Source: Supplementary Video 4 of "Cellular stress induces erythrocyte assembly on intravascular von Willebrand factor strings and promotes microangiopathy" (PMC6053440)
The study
The authors put human erythrocytes under stress and use microfluidic flow channels, patient blood and mice to ask whether and how these cells interact with the vessel lining and with von Willebrand factor (VWF), a protein that endothelial cells release when activated.

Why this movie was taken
It is one of four matching conditions (unstressed or stressed erythrocytes, over unstimulated or histamine-stimulated endothelial cells). Here erythrocytes (RBC) pre-incubated 6 h in hypertonic solution (frame label 880 mOsm; the paper's text says 850) are perfused over a layer of human umbilical vein endothelial cells (HUVEC) stimulated with 50 µM histamine. Flow is 1.5 dyne/cm²; the label reads 10 minutes of flow. Single greyscale panel, reflection interference contrast microscopy (RICM), which images cells close to the channel surface without a fluorescent marker; VWF is not labelled. The printed clock runs from 0 to 19.449, presumably seconds, over 47 frames (about 0.4 s apart). Scale bar 20 µm.

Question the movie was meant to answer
How do hypertonically stressed erythrocytes behave as they flow over histamine-stimulated endothelial cells?

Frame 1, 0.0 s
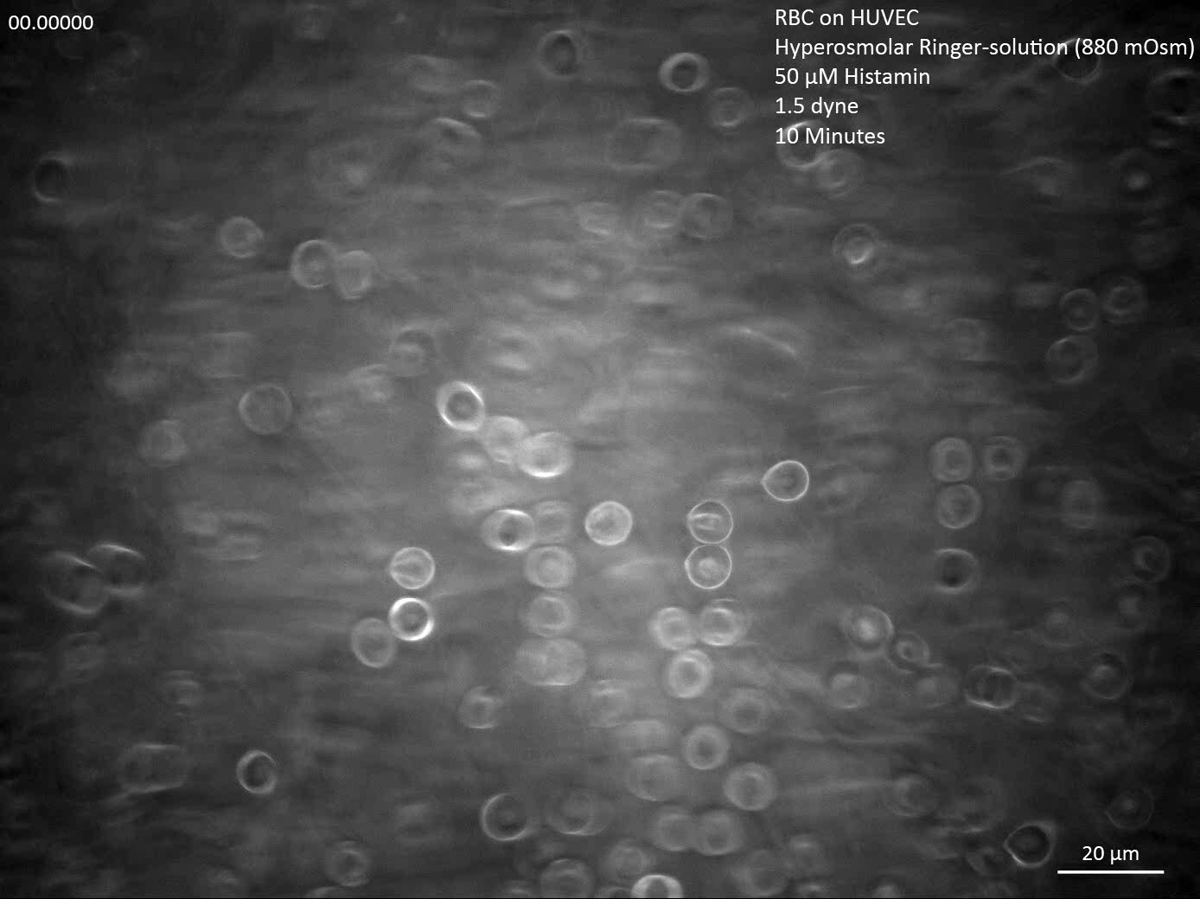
Two partners meet here: a HUVEC monolayer standing in for the vessel lining, and human erythrocytes passing over it at a low, vein-like shear. Healthy red cells normally slide past endothelium without sticking. Histamine is known to raise endothelial calcium through H1 receptors and trigger Weibel-Palade body exocytosis, releasing VWF that can stay anchored and be stretched by flow into sticky strings. Hypertonic stress shrinks erythrocytes and, in other work, raises their calcium and exposes phosphatidylserine on the outer membrane. The experiment asks whether a stressed red cell and an activated endothelium now hold on to each other.

After the labelled 10 minutes of flow, many erythrocytes already lie near the endothelial surface, singly and in short rows or clusters. Several have crisp rims, as expected of cells that are close to the surface and barely moving, while others are blurred or doubled along the same axis as the background streaks, probably because they are travelling. One crisp cell is drawn to a point on one side, along that axis, and another near the field's edge looks similar; this shape would fit a membrane pulled against a small anchor. A single frame cannot prove adhesion, since slow rolling or settling could look alike, and unlabelled VWF cannot be identified as the anchor. Cells that keep their place as others pass would settle it.

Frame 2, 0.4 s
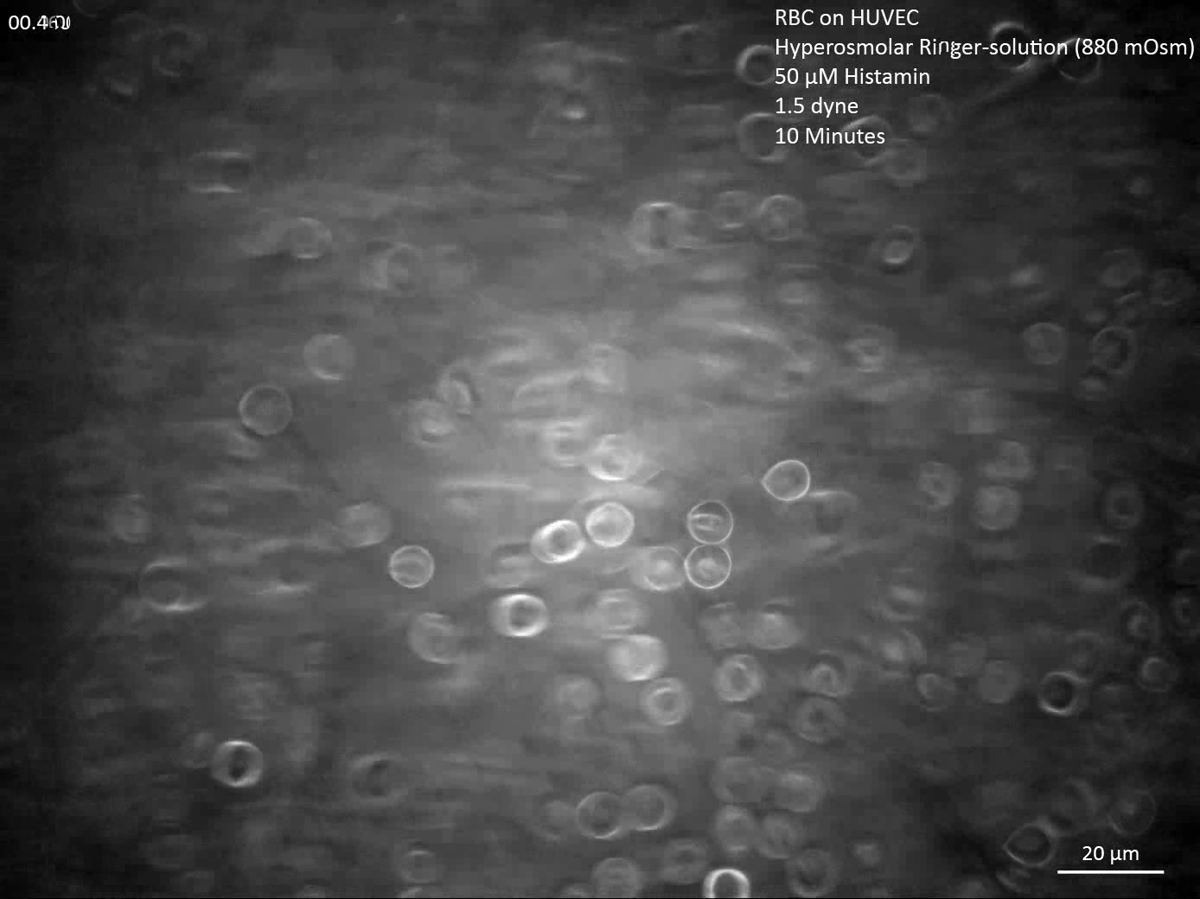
Some of the erythrocytes are now clearly held on the endothelium while their neighbours are carried off, which separates arrest from slow passage. Several sharply outlined cells keep their places, including the touching pair and the drawn-out cell beside it. Below another stationary cell, its bright-rimmed neighbour is gone, probably carried downstream. Recognisable pairs elsewhere have shifted together by roughly 10-15 µm in 0.46 s, about 22-33 µm/s if matched correctly. That seems slow for freely carried cells at this shear, so near-wall drag or brief contacts may be slowing them, while the streaks are probably faster cells.

Flow runs away from the tip of the drawn-out cell, so its point faces upstream, as expected if a small membrane attachment bears the drag. Stretched VWF could be that anchor, but another endothelial receptor would look the same. The earlier note equated crisp rims with little movement; some thick-rimmed cells evidently do travel, so position is the better test. Bond lifetime remains unknown after less than half a second.

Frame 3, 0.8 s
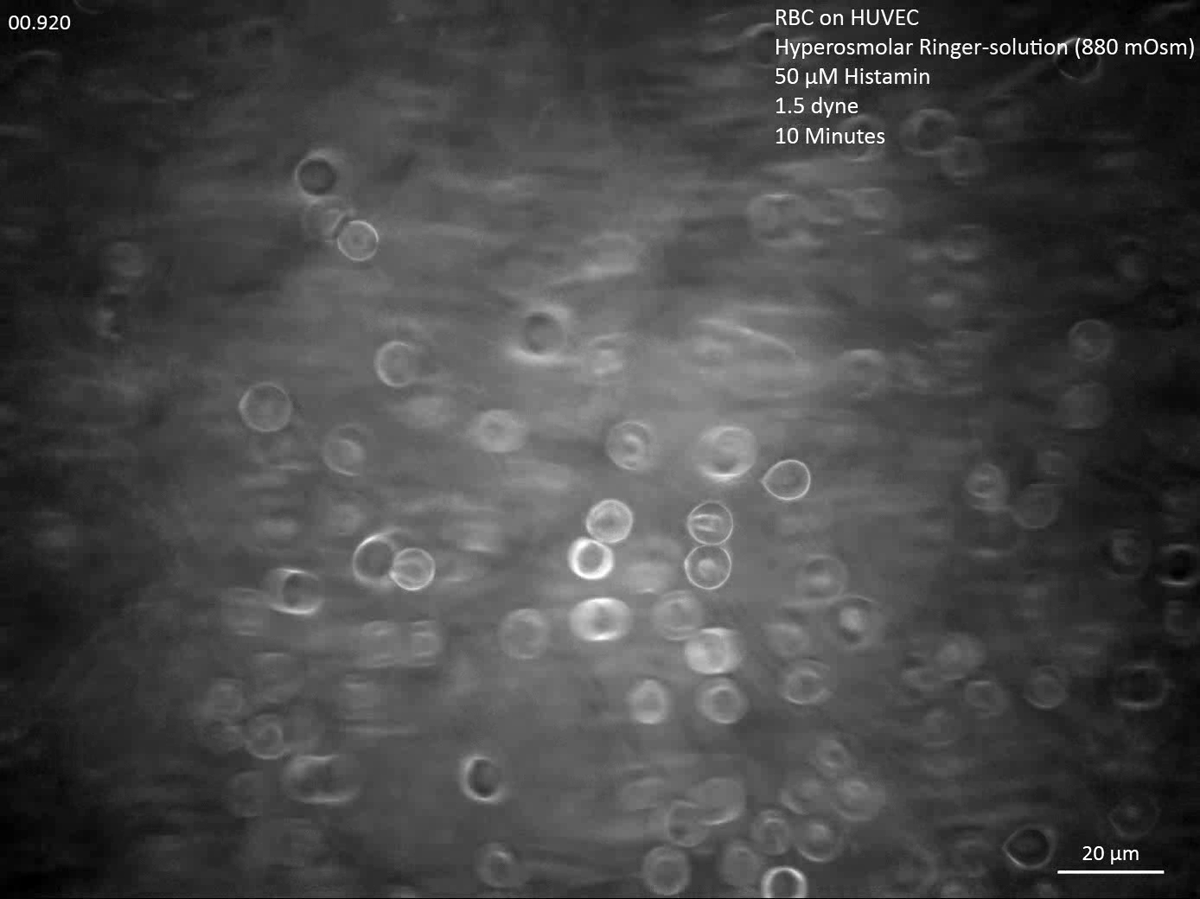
The endothelium keeps its grip on the same few erythrocytes. The touching pair, the drawn-out cell and several single cells hold their positions while neighbours move on. The pair's interior patterns and the upstream-pointing tip are also little changed, which argues against rolling or spinning in place and for attachments that last through this second interval.

The passing cells crawl along together. Several, if matched correctly, advance about 11-15 µm, roughly 25-35 µm/s, without losing formation. Such similar steps suggest that closeness to the wall is slowing them all, whereas randomly forming and breaking bonds should give more uneven steps.

One bright-rimmed cell just upstream of a held cell moves only about 6-7 µm and ends up beside it, probably deflected around it. Another now presses against, or overlaps, a different held cell. Arrested cells may therefore act as obstacles that delay others, although neither contact shows that red cells bind each other. What holds the arrested cells remains unidentified.

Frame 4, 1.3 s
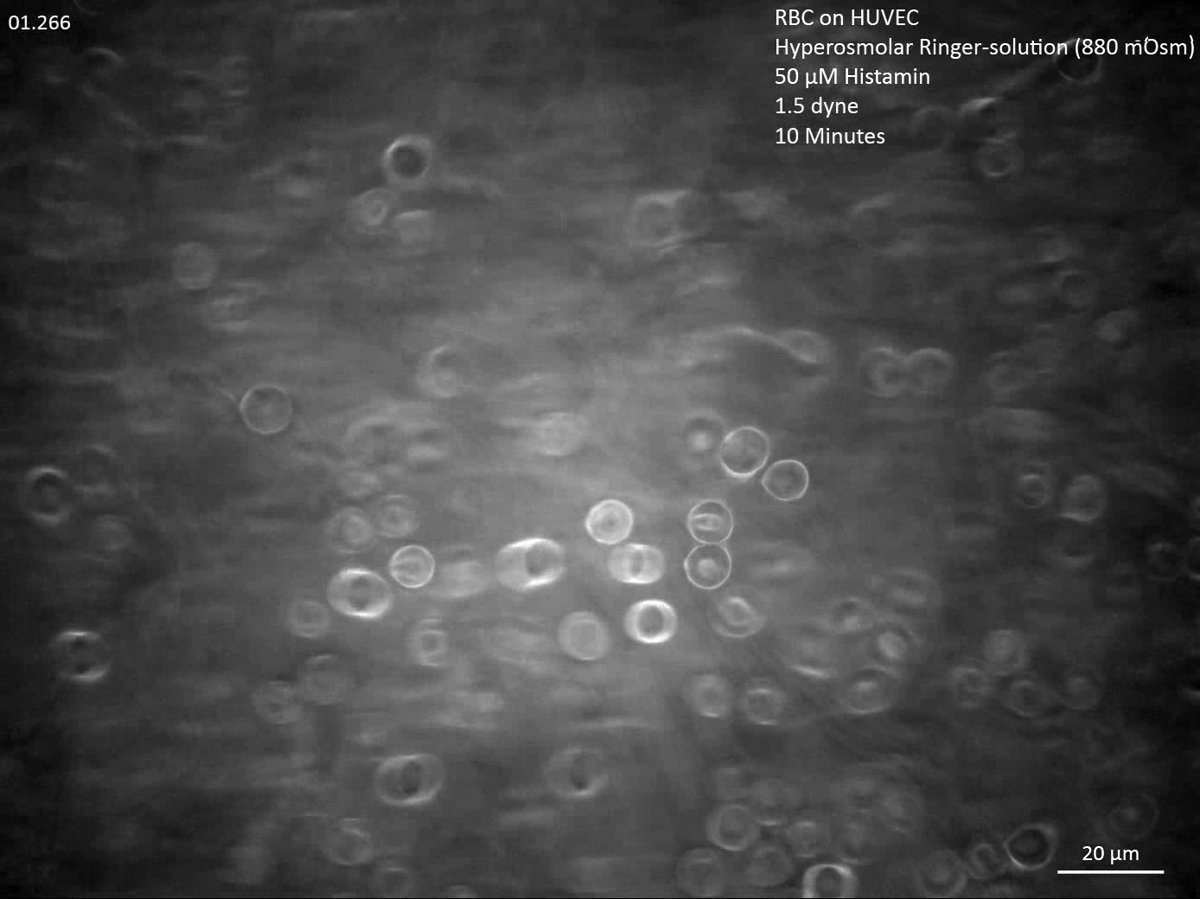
The endothelium appears to catch another erythrocyte. Just upstream of the tip of the drawn-out cell, a cell that was smeared by motion now has a single crisp outline. If it is the same cell, it advanced only about 3 µm while nearby cells covered 8-14 µm. That fits a moving cell being stopped within about 0.35 s, as when a first bond forms and takes up the drag. It lies almost against the drawn-out cell, so the two may share a sticky patch of endothelium, possibly anchored VWF. It must stay put to count as firm adhesion.

The touching pair and other held cells have not moved. The bright-rimmed neighbour delayed beside a held cell has moved on by about 8 µm, and the overlapping cell is no longer against its held cell. These contacts were therefore brief, favouring obstruction over lasting red cell-red cell bonding. Some dark-centred cells advance further, about 17 µm, probably because they travel higher above the endothelium in faster flow.

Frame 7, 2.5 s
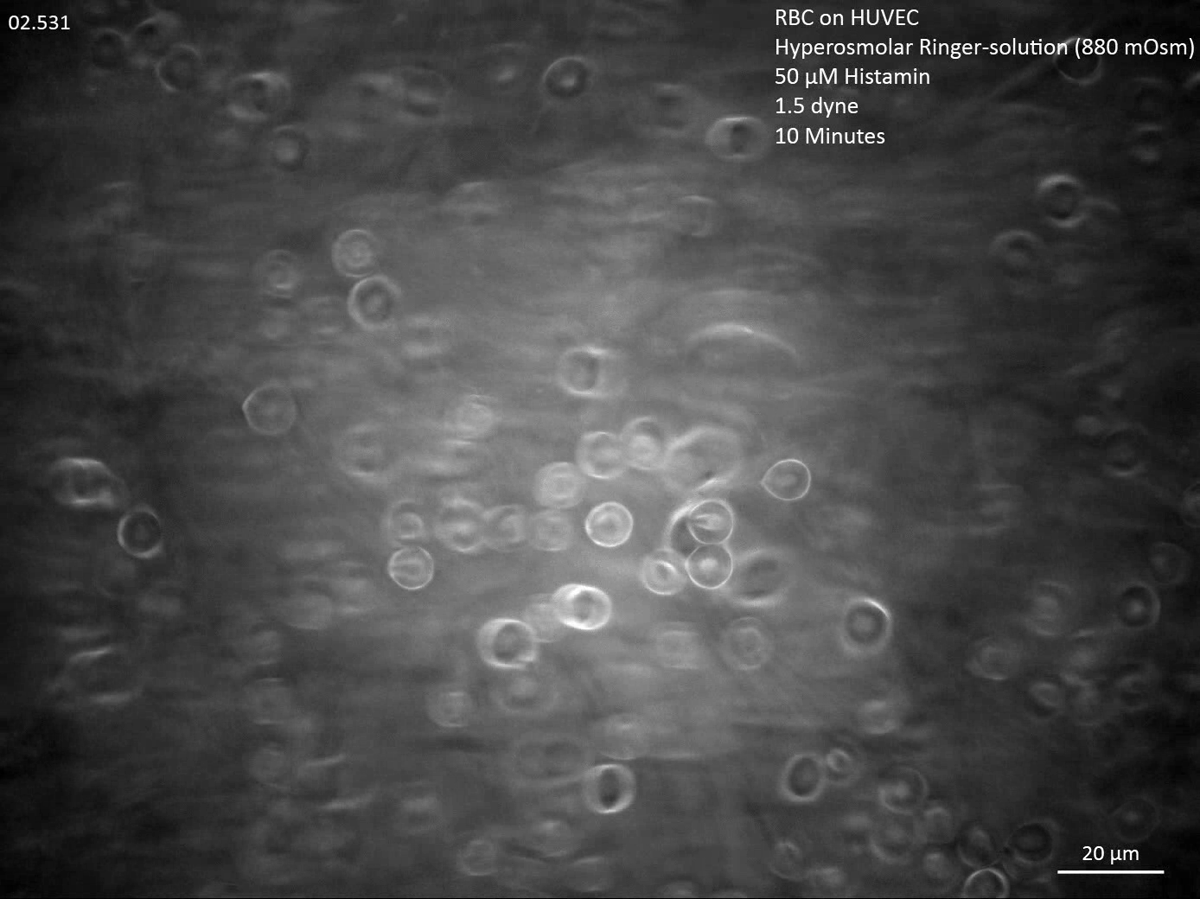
The endothelium holds its established captives, but lets go of the newest one. The cell that seemed caught just upstream of the drawn-out cell was gone by the next frame, so my earlier note was too hopeful: this was a transient bond or a brief collision, not firm adhesion.

The touching pair and the other held cells stay in place, so their attachments have now lasted about 2.5 s. Two thick-rimmed erythrocytes ran up against the pair, slowed to roughly 2-5 µm per frame while free neighbours covered about 14 µm, and were diverted to either side. One is still curved against the pair's upper cell; the other has probably slipped past. The pair did not shift, so its anchorage withstood the crowding, while the incoming cells showed no lasting adhesion to it.

A separate held cell farther upstream now tapers to an upstream point, as if drag were pulling its membrane from a small attachment. A VWF tether would fit, but remains unproven.

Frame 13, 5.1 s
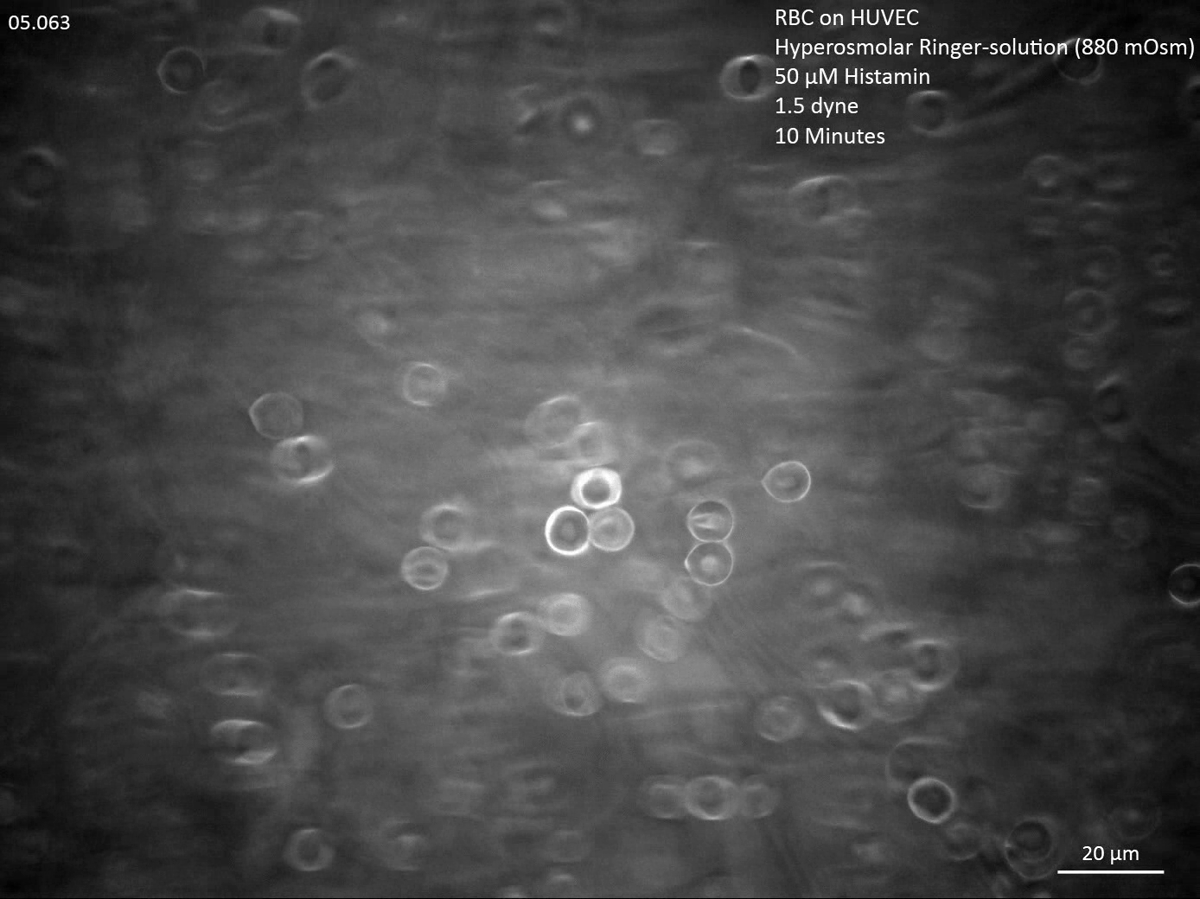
The endothelium's anchors bear extra load as passing erythrocytes pile up against the cells it holds, and two more cells have settled in. At the upstream margin a crisp cell that arrived about 2.5 s ago has since stayed within about 1 µm. At the downstream margin another has lodged partly over a pointed captive and remained there for over 2 s, so not every contact between red cells is brief.

The touching pair and the drawn-out cell hold for about 5 s. A short train runs up against the single held cell upstream of the pair. One member, if tracked correctly, skirts it, lingers against the pair's lower cell, then slides past. Two more, with bright thick rims, now press on that same held cell, which yields by only about 1 µm.

A held erythrocyte with a bar-like interior pattern, about 37 µm upstream of the single held cell, stayed put until two cells ran into it. It has now slipped about 2.5 µm downstream while its interior pattern changed. Its anchor has probably stretched, or some bonds have broken. The pair's lower cell now shows a small upstream point, consistent with a localised attachment under drag.

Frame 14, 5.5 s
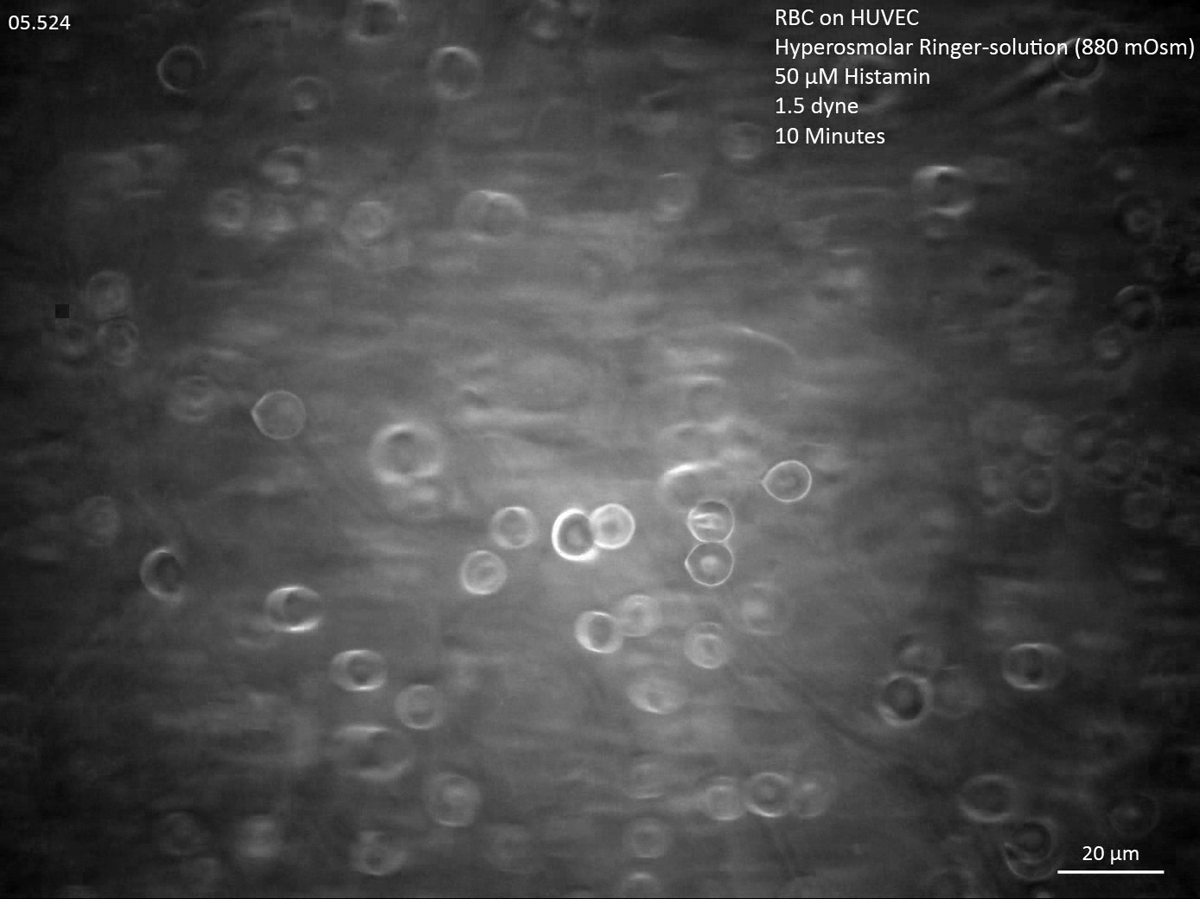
The endothelium loses one of its captives. The bar-marked erythrocyte that had just slipped about 2.5 µm under collision now advances about 11 µm in 0.46 s, as fast as its free neighbours, so its remaining bonds have given way. It had held for at least 4.7 s before the collision. The partial slip followed by full release fits an attachment failing in steps, with the impact the probable trigger.

Other anchors withstand the crowding. Of the two thick-rimmed erythrocytes pressing on the single held cell, the one at its flank has gone. The one directly upstream is still stalled, creeping only about 2 µm and partly overlapping the held cell, while free neighbours advance about 11-15 µm. Flow sweeps a flanking cell past but pins a head-on cell against the obstacle. I would guess drag on one such cell is tens of piconewtons, probably shared by several bonds.

The tapered cell farther upstream has also lost the neighbour touching it and keeps its upstream point, although it has crept a little under 1 µm downstream. Its taper therefore reflects flow drag on its own anchor rather than squeezing by the neighbour. The touching pair and the drawn-out cell remain arrested.

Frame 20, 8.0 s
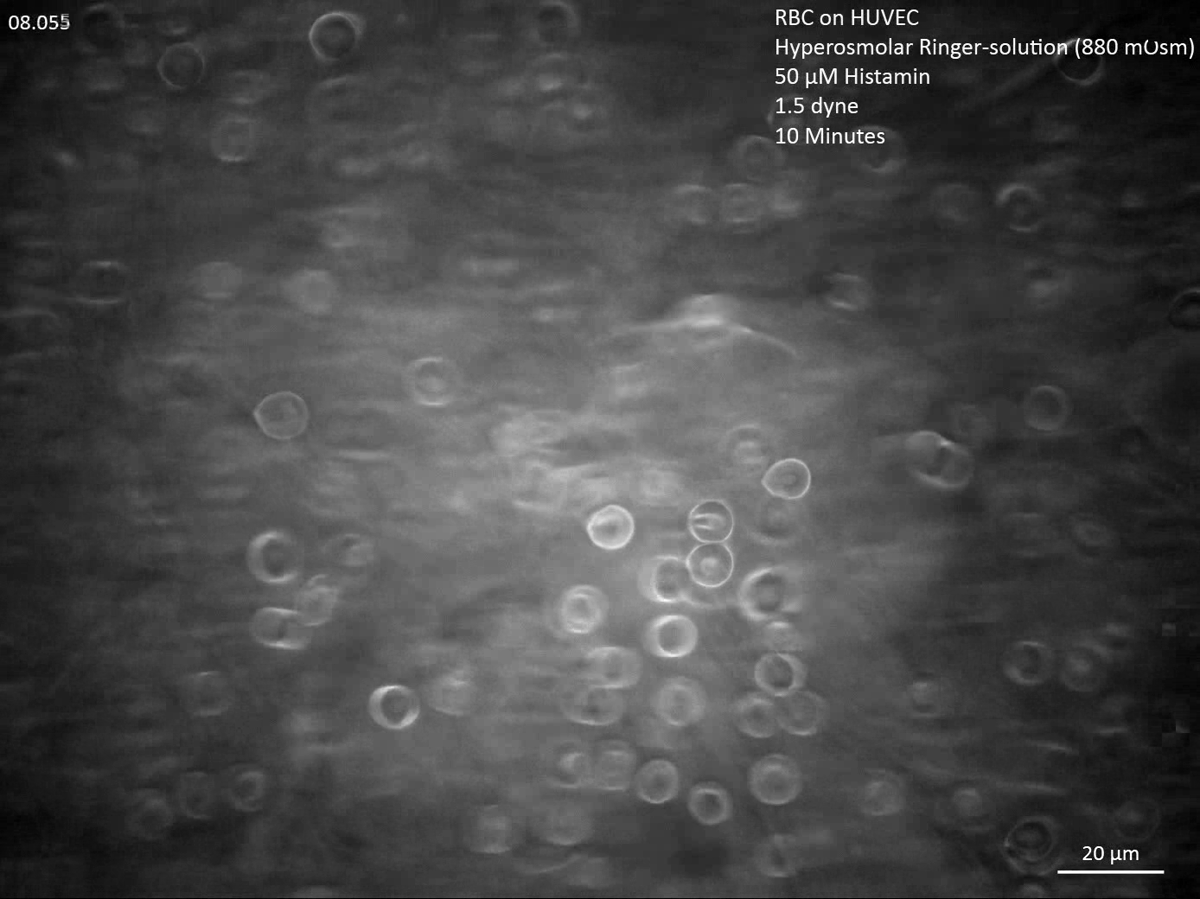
The endothelium's remaining anchors survive repeated collisions, and it probably takes a new cell. The touching pair, drawn-out cell, tapered cell and single held cell stay within about 1 µm of their places, so their attachments now span about 8 s. At the field's side margin a thick-rimmed erythrocyte arrived about 6.3 s and has crept only about 1 µm in the 1.7 s since, with no held cell visible in its path, so a bond to the endothelium is likely.

The released bar-marked cell, if tracked correctly, advanced about 7 µm, paused for one 0.35 s step of about 1.5 µm without touching a held cell, and then moved on to the pair's lower cell. The pause would fit a brief new bond. It was part of a short queue there, during which the lower cell's point became less evident, perhaps because its neighbour shields it from flow.

The thick-rimmed cell pinned head-on was released by the next frame; a faint ring around the pair suggests that it may have lifted over. Two successive erythrocytes stalled beside the drawn-out cell's tip, each creeping about 1.5 µm before being swept away. Steric blocking explains this most simply. The single held cell, freed of contact, shows a small upstream point, so it too probably hangs from a localised anchor.

